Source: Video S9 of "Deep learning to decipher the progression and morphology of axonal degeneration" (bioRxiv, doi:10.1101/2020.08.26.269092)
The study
The authors grow cortical neurons from embryonic day 14 CD1 mice in a microfluidic device whose microgrooves separate axons from cell bodies. They treat the axons with hemin, a hemolysis product used to model hemorrhagic stroke in vitro, and analyse time-lapse images with neural networks.

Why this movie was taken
To follow hemin-treated axons and their automatic segmentation together. If it is S9, the dose is 200 µM. Left: label-free phase contrast. Right: matching segmentation; in the paper's CNN scheme, black is background, dark grey axon, intermediate grey axonal swelling and light grey axonal fragment. These are computed classes, not stains. One frame every 30 min; the printed clock runs from 1.5 to 24.0 hours. Scale bar 100 µm if S9 (50 µm in Videos S1-S4).

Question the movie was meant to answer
Does the form of the axons change over a day in hemin, and if so how, when and where along them?

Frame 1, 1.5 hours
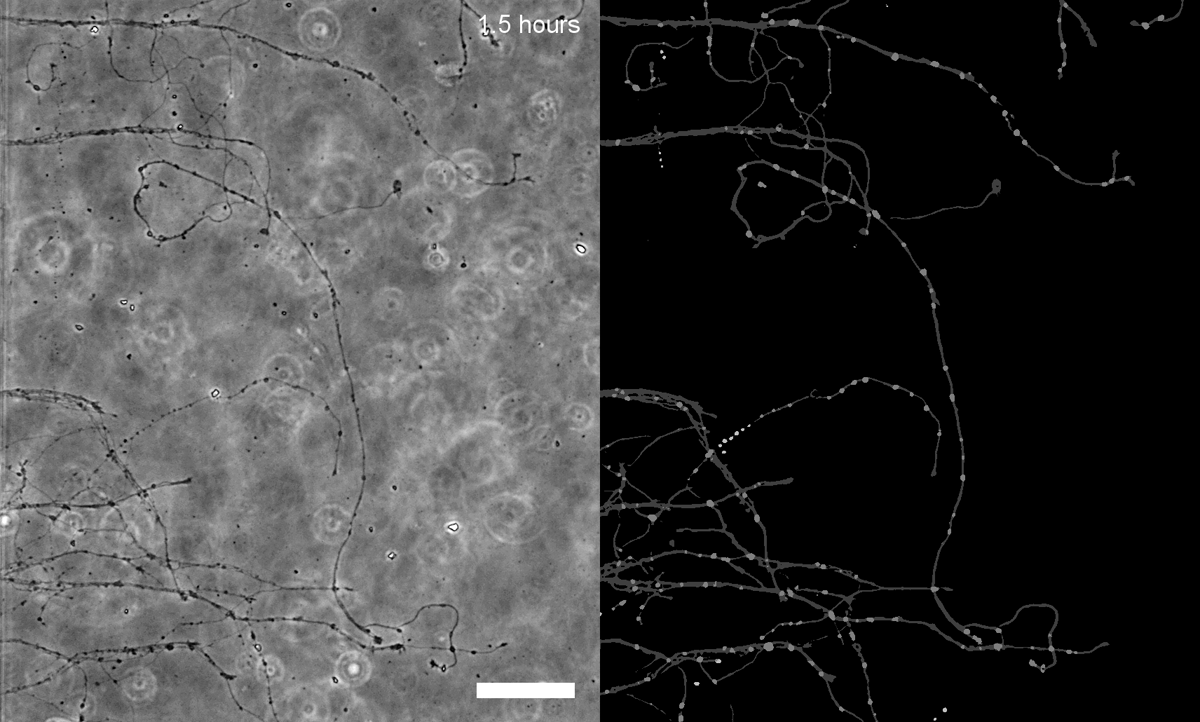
These are distal axons of mouse cortical neurons, separated from their cell bodies by microgrooves. Most enter as loose bundles from one side, probably the groove exits, then branch, loop and end in free tips, some slightly expanded like growth cones. An axon makes little of its own protein. Kinesin and dynein carry organelles and survival factors along its microtubules, while mitochondria supply ATP locally, so damage at one point can jam traffic or starve the stretch beyond it. Hemin, an iron porphyrin released from lysed blood, is known from other work to drive oxidative and lipid damage. The experiment asks whether axons swell and break under it, and where.

At 1.5 h most axons are still continuous, and the long ones can be traced to their tips. Many already carry small dense varicosities, which the network classes as swellings; some may be normal organelle clusters or boutons. One thin arching axon is worse off: it is beaded along much of its length, and a stretch where it leaves the bundles is a row of separate dots classed as fragments, although its distal part remains continuous. Damage is therefore local and uneven between neighbours. Without a pre-treatment frame, I cannot say whether hemin caused it.

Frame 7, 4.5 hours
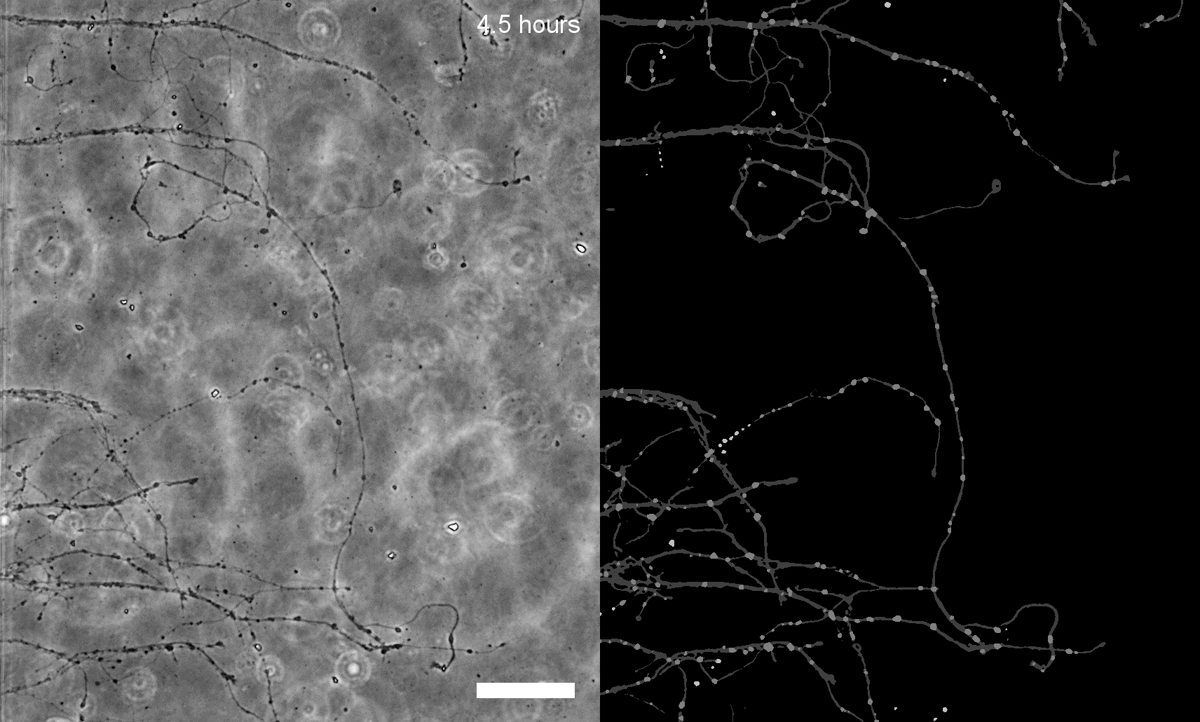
Over these three hours the axons enter a slow phase of local swelling, without collapse: the long axons and bundles keep their paths and most stay continuous. The area classed as swelling rises by about a sixth while the area classed as axon barely falls. On the uppermost long axon, the network marks more swellings before the terminal curve and a thinner link beyond them. One side of its forked tip has shortened slightly and rounded up. The arching axon's row of fragments persists without clearly spreading, but its terminal stretch has become finer and fainter beyond a rounder bead. Cargo piling up where transport is impaired, or local loss of volume control, could fatten one point and thin its neighbour; phase contrast cannot separate these.

From about 3 h, a few more fragments are called among the fine branches near the presumed groove exits, though some isolated dots may be debris. Damage is still not uniform. One short, thick axon has crept forward about 5 µm, although a swelling with a pale link beyond it now marks its shaft. A fine curled neurite between the two uppermost bundles advances about 8 µm behind a growth cone with filopodia, so growth machinery still works beside the damage.

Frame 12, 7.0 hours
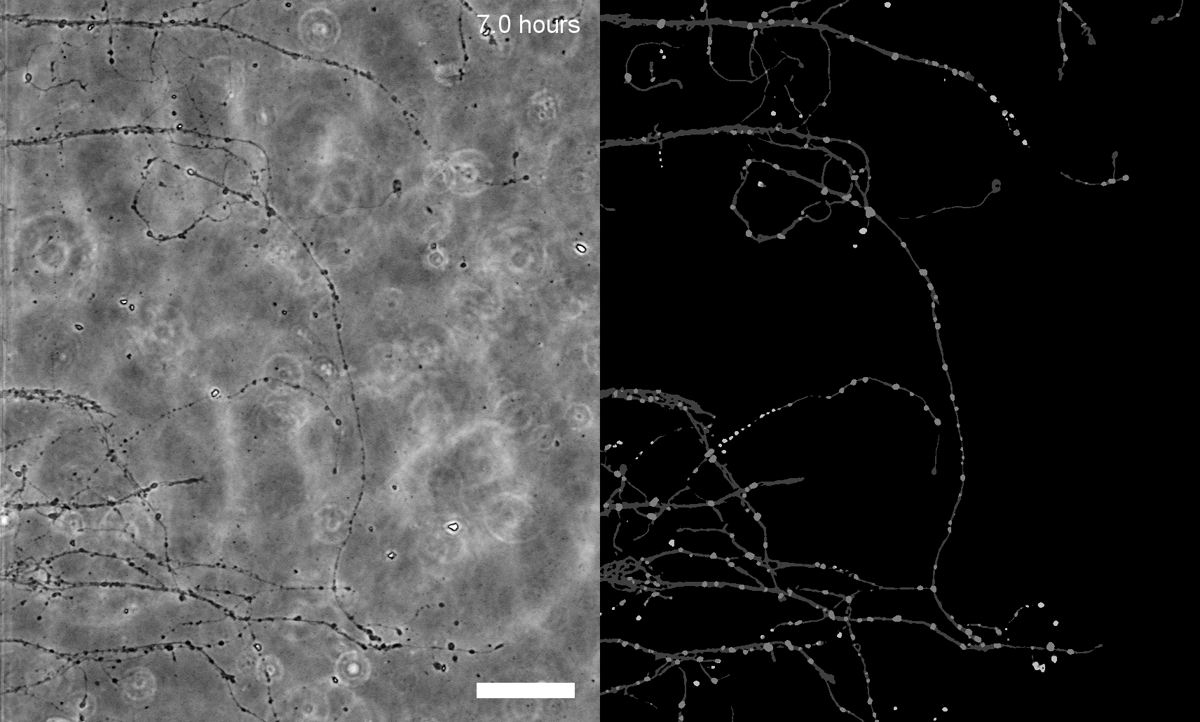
Some terminal branches now move from swelling to breakup, quickly and locally. The looping terminal branch at the far end of the long axons is continuous at 6.0 h and a scatter of dots at 6.5 h, in phase contrast as well as in the mask, while its parent axons and a neighbouring tip remain. Loss of a whole branch within 30 min suggests that a threshold was crossed. In cut sensory axons, calcium rises just before fragmentation and activates the protease calpain (PMC8973397); nothing here reports either.

The uppermost axon fails more gradually: its thin link drops out by 5.0 h, then nearby swellings are reclassed as fragments from 6.5 h. This fits thinning between swellings preceding rupture, although an out-of-focus ring overlies part of the gap, so a fine thread could persist. The arching axon's fragment row lengthens distally.

Growth is ending unevenly. The short thick axon creeps on until about 6.0 h and then stops, whereas the curled neurite's growth cone gains another 11 µm or so by 7.0 h. Swellings can also move: a round one travels along the looping branch toward the upper junction from about 5.5 h. A fine meshwork becomes conspicuous near the presumed lower groove exits, perhaps new sprouts or rearranged branches.

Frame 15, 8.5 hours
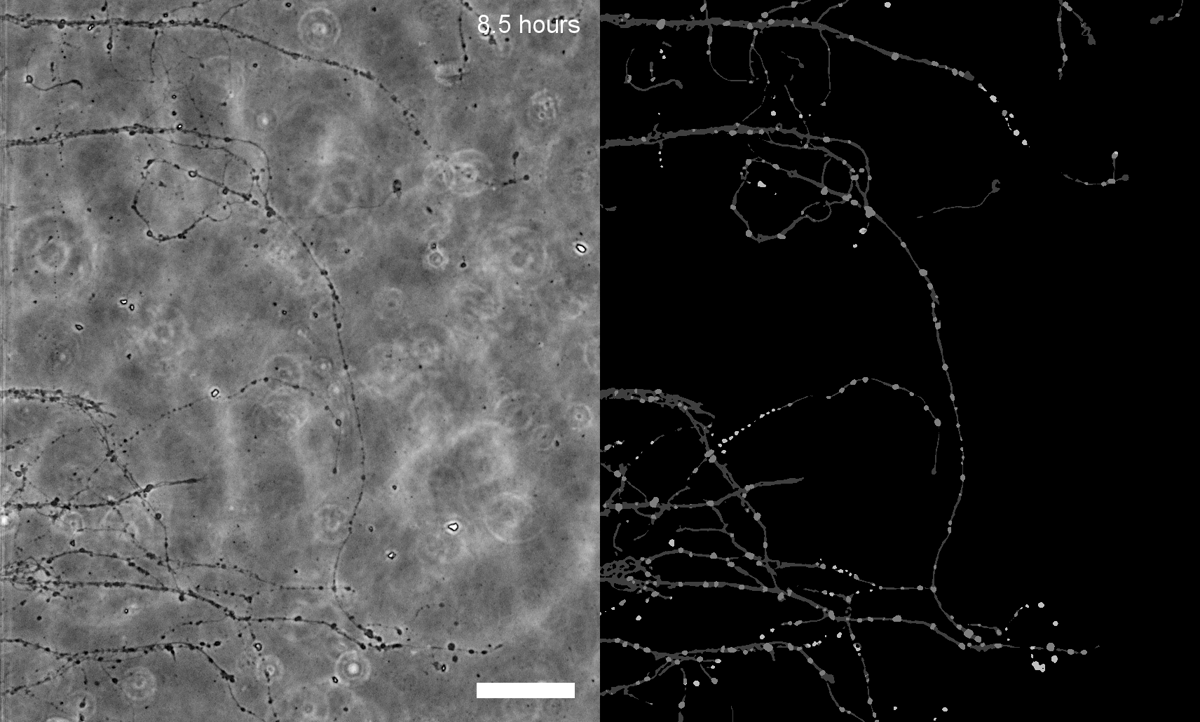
Axon loss now spreads in small steps from weak points, while the main bundles and the long descending axon stay continuous. On the uppermost axon, a short additional stretch on the groove side of the gap turns from swollen axon to fragments. The severed end is therefore breaking back toward the cell body, although its detached-looking fork also fragments in places.

A lower axon shows another pattern: by 8.5 h, a beaded mid-portion near its junction with its neighbours is reclassed as fragments, while the axon beyond it remains continuous. Failure can thus begin along the shaft, not only at tips, probably where swellings are joined by thin, poorly supplied links. The mask alone could exaggerate this, since a fine thread may survive below detection.

Elsewhere a swelling draws back instead. On a branch hanging from the uppermost bundle, beads fuse and the larger one slides about 15 µm toward the bundle, leaving a thinner thread behind. The main swelling on the short thick axon also moves a few micrometres toward its base while the tip stands still. Contents are probably being withdrawn from distal parts, by motors or by membrane tension. The curled neurite has stopped too, its growth cone narrowing to a thick club. The arching axon changes little, its distal part outlasting the broken stretch.

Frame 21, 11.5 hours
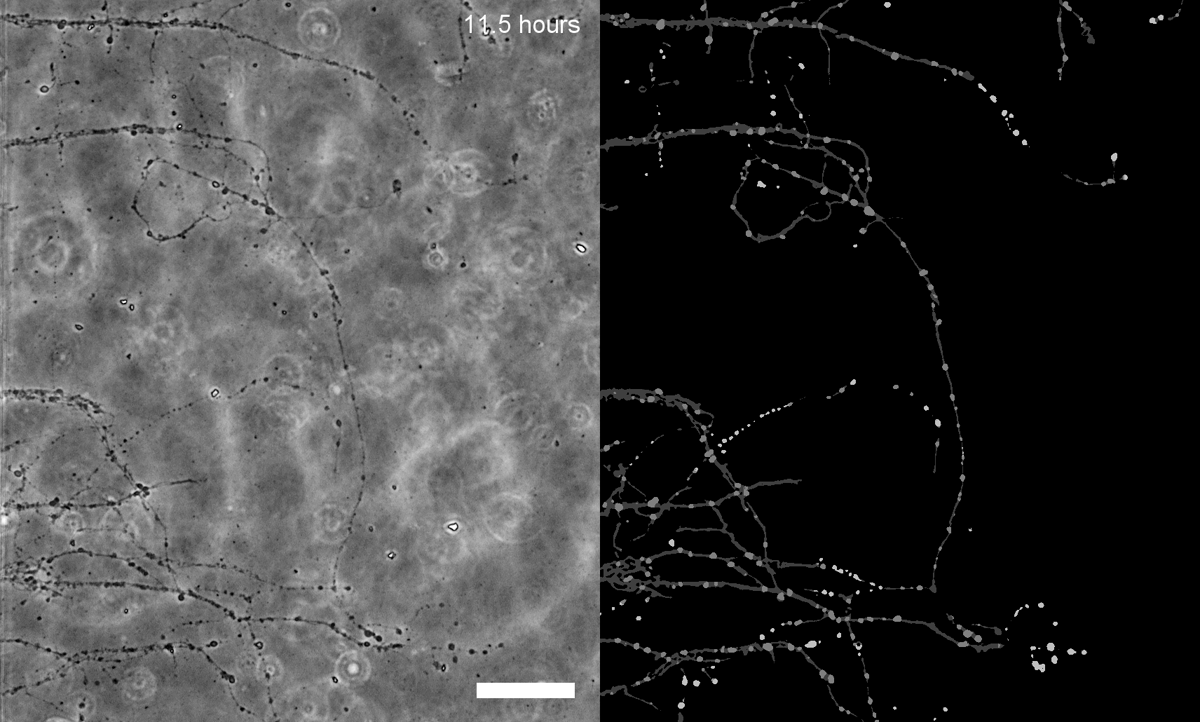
The arching axon now loses its distal half, so the stretch that had outlived the broken part has failed too. It is continuous over the crest at 8.5 h, develops gaps by about 10 h, and is mostly separate dots by 11.5 h, with only a short terminal piece still classed as axon. Earlier breakage had probably cut this stretch off from transport. In other severed axons, a lag precedes disintegration while NMNAT2 and then NAD+ run down (PMC5241118), but direct hemin injury could do the same.

The curled neurite that grew until 7 h collapses faster. At 9.0 h its large swelling stretches and a second one forms; by 9.5 h its link to the rest of the axon is gone, and the remaining thread then breaks. Recent growth gave no protection. Most of the fine branches linking the two uppermost bundles also drop out, the hanging branch now ending in a bulb close to its bundle.

By about 11 h the long descending axon no longer connects to its former terminal in the mask, and the outermost lower tip has become fragments. The thick bundles stay continuous but are not spared: the two uppermost carry nearly twice their initial area of swelling. Swellings remain mobile, as the round one on the looping branch moves another 24 µm toward the junction.

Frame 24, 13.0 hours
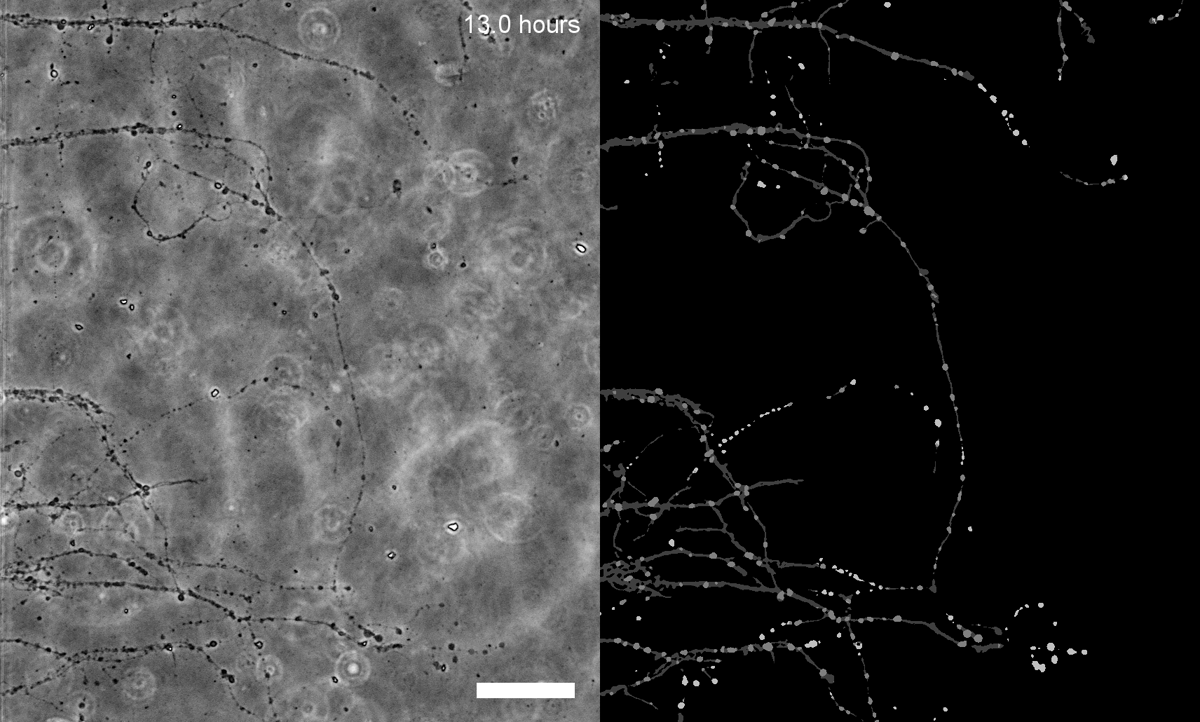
The axons are now in a comparatively quiet phase: the main bundles, the long descending axon and the short thick axon keep their paths and approximate lengths, and no further major branch breaks. The uppermost axon's severed end has almost stopped breaking back, and the arching axon's remnants mostly stay in place. Separated pieces can therefore persist for hours.

The surviving shafts are still changing, however. A short stretch of the long descending axon is now called fragments for the first time, between larger beads partway along, although its dots still line up in phase contrast. This is probably thinning between beads rather than a proven break.

Swellings also rearrange inside the same axon. A separate bead below a cluster persists to 12.5 h and is absent at 13.0 h, while the cluster's lowest bead has enlarged. The bead may have slid toward the junction and merged, as swellings on other branches have moved, or it may have shrunk as its neighbour swelled. Either suggests that contents are being redistributed without breakage. Half-hour sampling cannot distinguish these, nor show whether long-range transport still works.

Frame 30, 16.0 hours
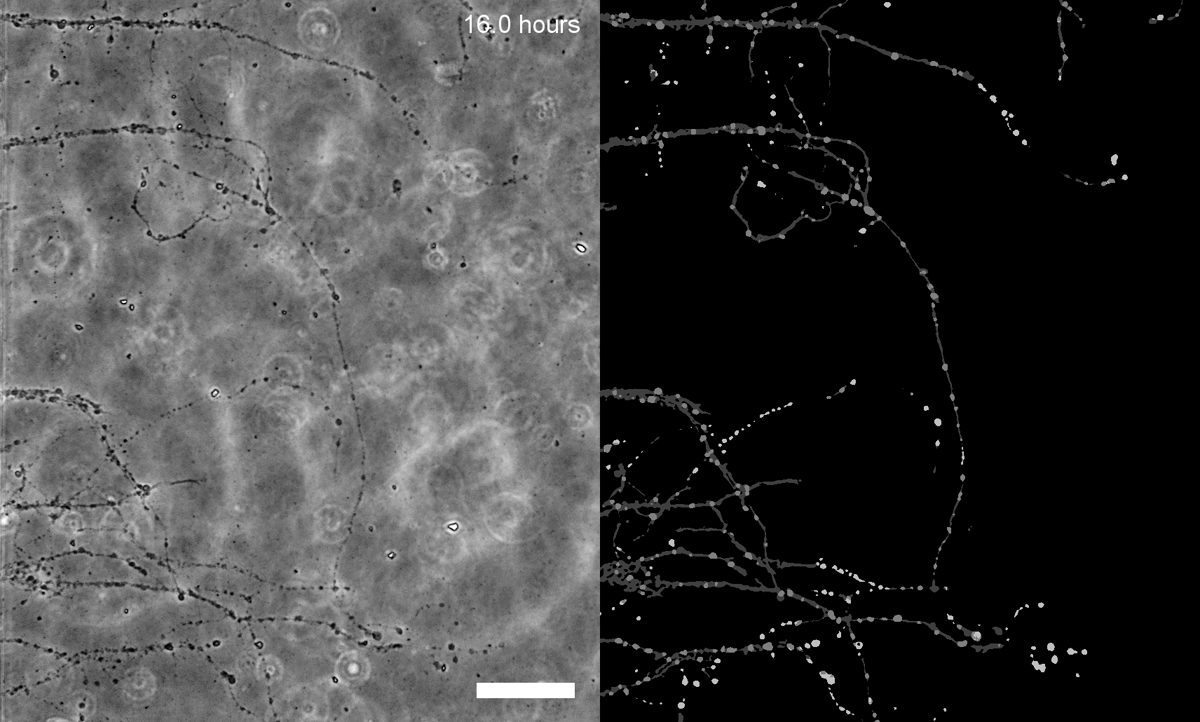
The surviving axons remain in a slow phase, and the remaining losses fall mainly on fine distal or side branches. The uppermost axon's break does not visibly advance. The thick bundles and the long descending axon keep their paths, but the bundles are now strings of rounded beads in phase contrast, and the descending axon's mid-shaft fragment calls persist. Outlines are therefore lasting longer than normal internal structure.

The largest new losses are around the lowest axon. From about 14 h its swollen side-branch ending and the thin tail beyond it turn from axon and swelling to fragments, with separated balls visible in phase contrast. The side branch running down from the lower junction is partly reclassed as well, though some of these calls may be borderline. The looping branch parts at its bend from about 14.5 h, and a round bead begins to slide away from the break. The arching axon's last piece shrinks to a trace.

The short thick axon has not collapsed, but the link near its base is now faint in phase contrast. Fine branches probably have less reserve of ATP and cytoskeleton, whereas thicker or bundled shafts, perhaps still supplied through the grooves, can hold their outline despite swellings.

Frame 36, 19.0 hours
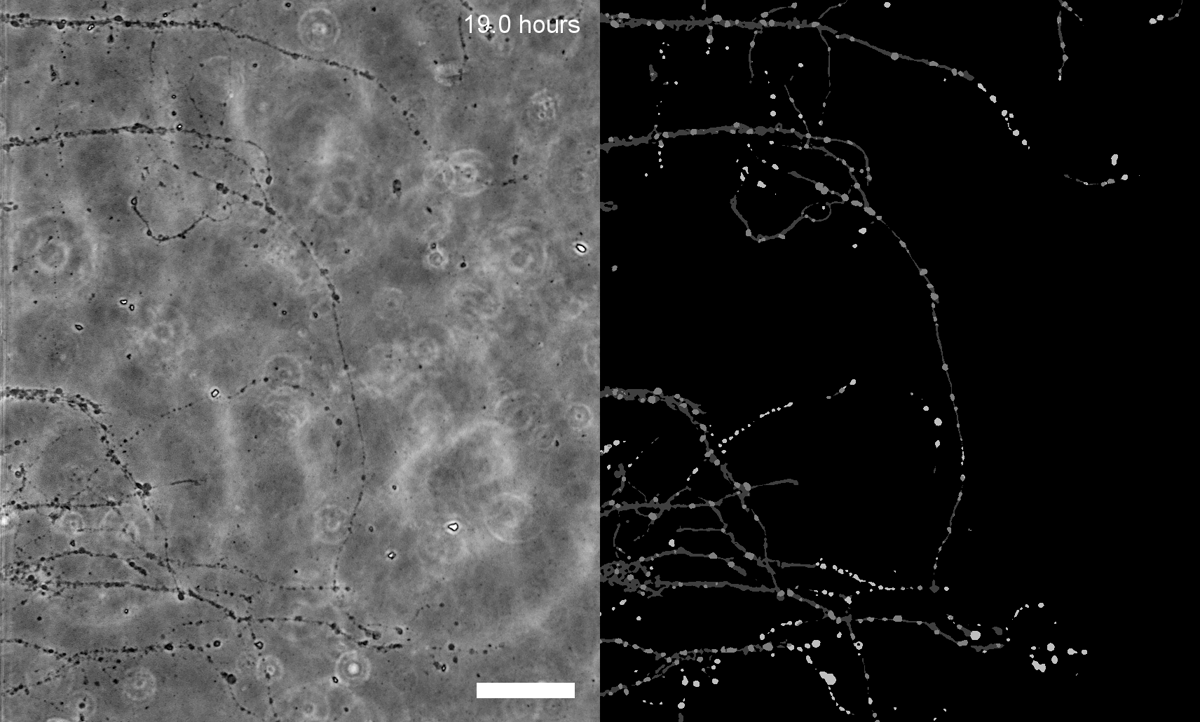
Retraction of a broken end is now the clearest event. The looping branch has parted at its bend, and a round bead that has become the new end of its lower arm slides about 20 µm away from the break between 16.0 and 18.5 h, leaving fragments where the arm ran, and then stops. The bead therefore marks a retreating end, not only a place where cargo stopped. Loss of attachment, tension in the remaining arm or withdrawal by motors could each drive this. The upper arm is left as a swollen stub toward the junction, where the round swelling that travelled earlier has now merged with its neighbour.

The short thick axon keeps its tip position but is failing near its base. The network loses the link there from 17.0 h, recovers at most a hair of it at 18.5 and 19.0 h, and phase contrast shows only a faint trace. This is thinning to near or actual rupture, beside the basal swelling noted earlier, without the tip pulling back.

The main bundles keep their paths. The uppermost axon's severed end and the old fragment rows barely move, so damage is not sweeping steadily back through the surviving shafts.

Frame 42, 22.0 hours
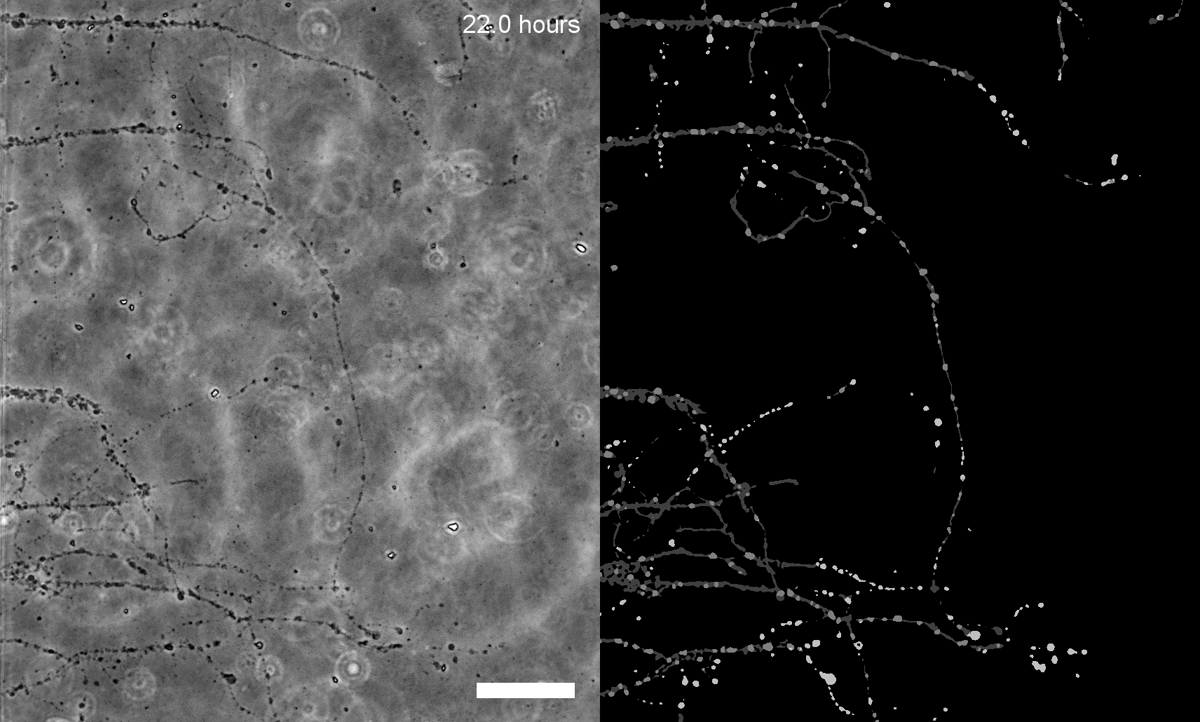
The short thick axon is now separated near its base in the mask rather than failing at its tip. From 19.5 h the link beside its basal swelling stays absent, and the gap widens by a few micrometres while the distal piece remains in place. This strengthens the earlier reading of thinning there, but a thread below detection could remain. Retraction would have pulled the tip back, so narrowing of a poorly supplied link, perhaps from cytoskeletal loss, fits better. The distal piece would then be an isolated remnant still holding its shape, as others have.

Damage also creeps through a thicker axon. On the long descending axon the fragment area roughly doubles, and a large mid-shaft bead and smaller beads near its lower end are reclassed, though the beads keep their line in phase contrast. Where the upper of the lower bundles bends into its descending stretch, swellings give way to fragment calls and the mask shows a gap at 22.0 h, but beads still bridge it in phase contrast, so I would not call a break.

The old fragment rows, the looping branch's retreated end and the uppermost axon's severed end barely move.

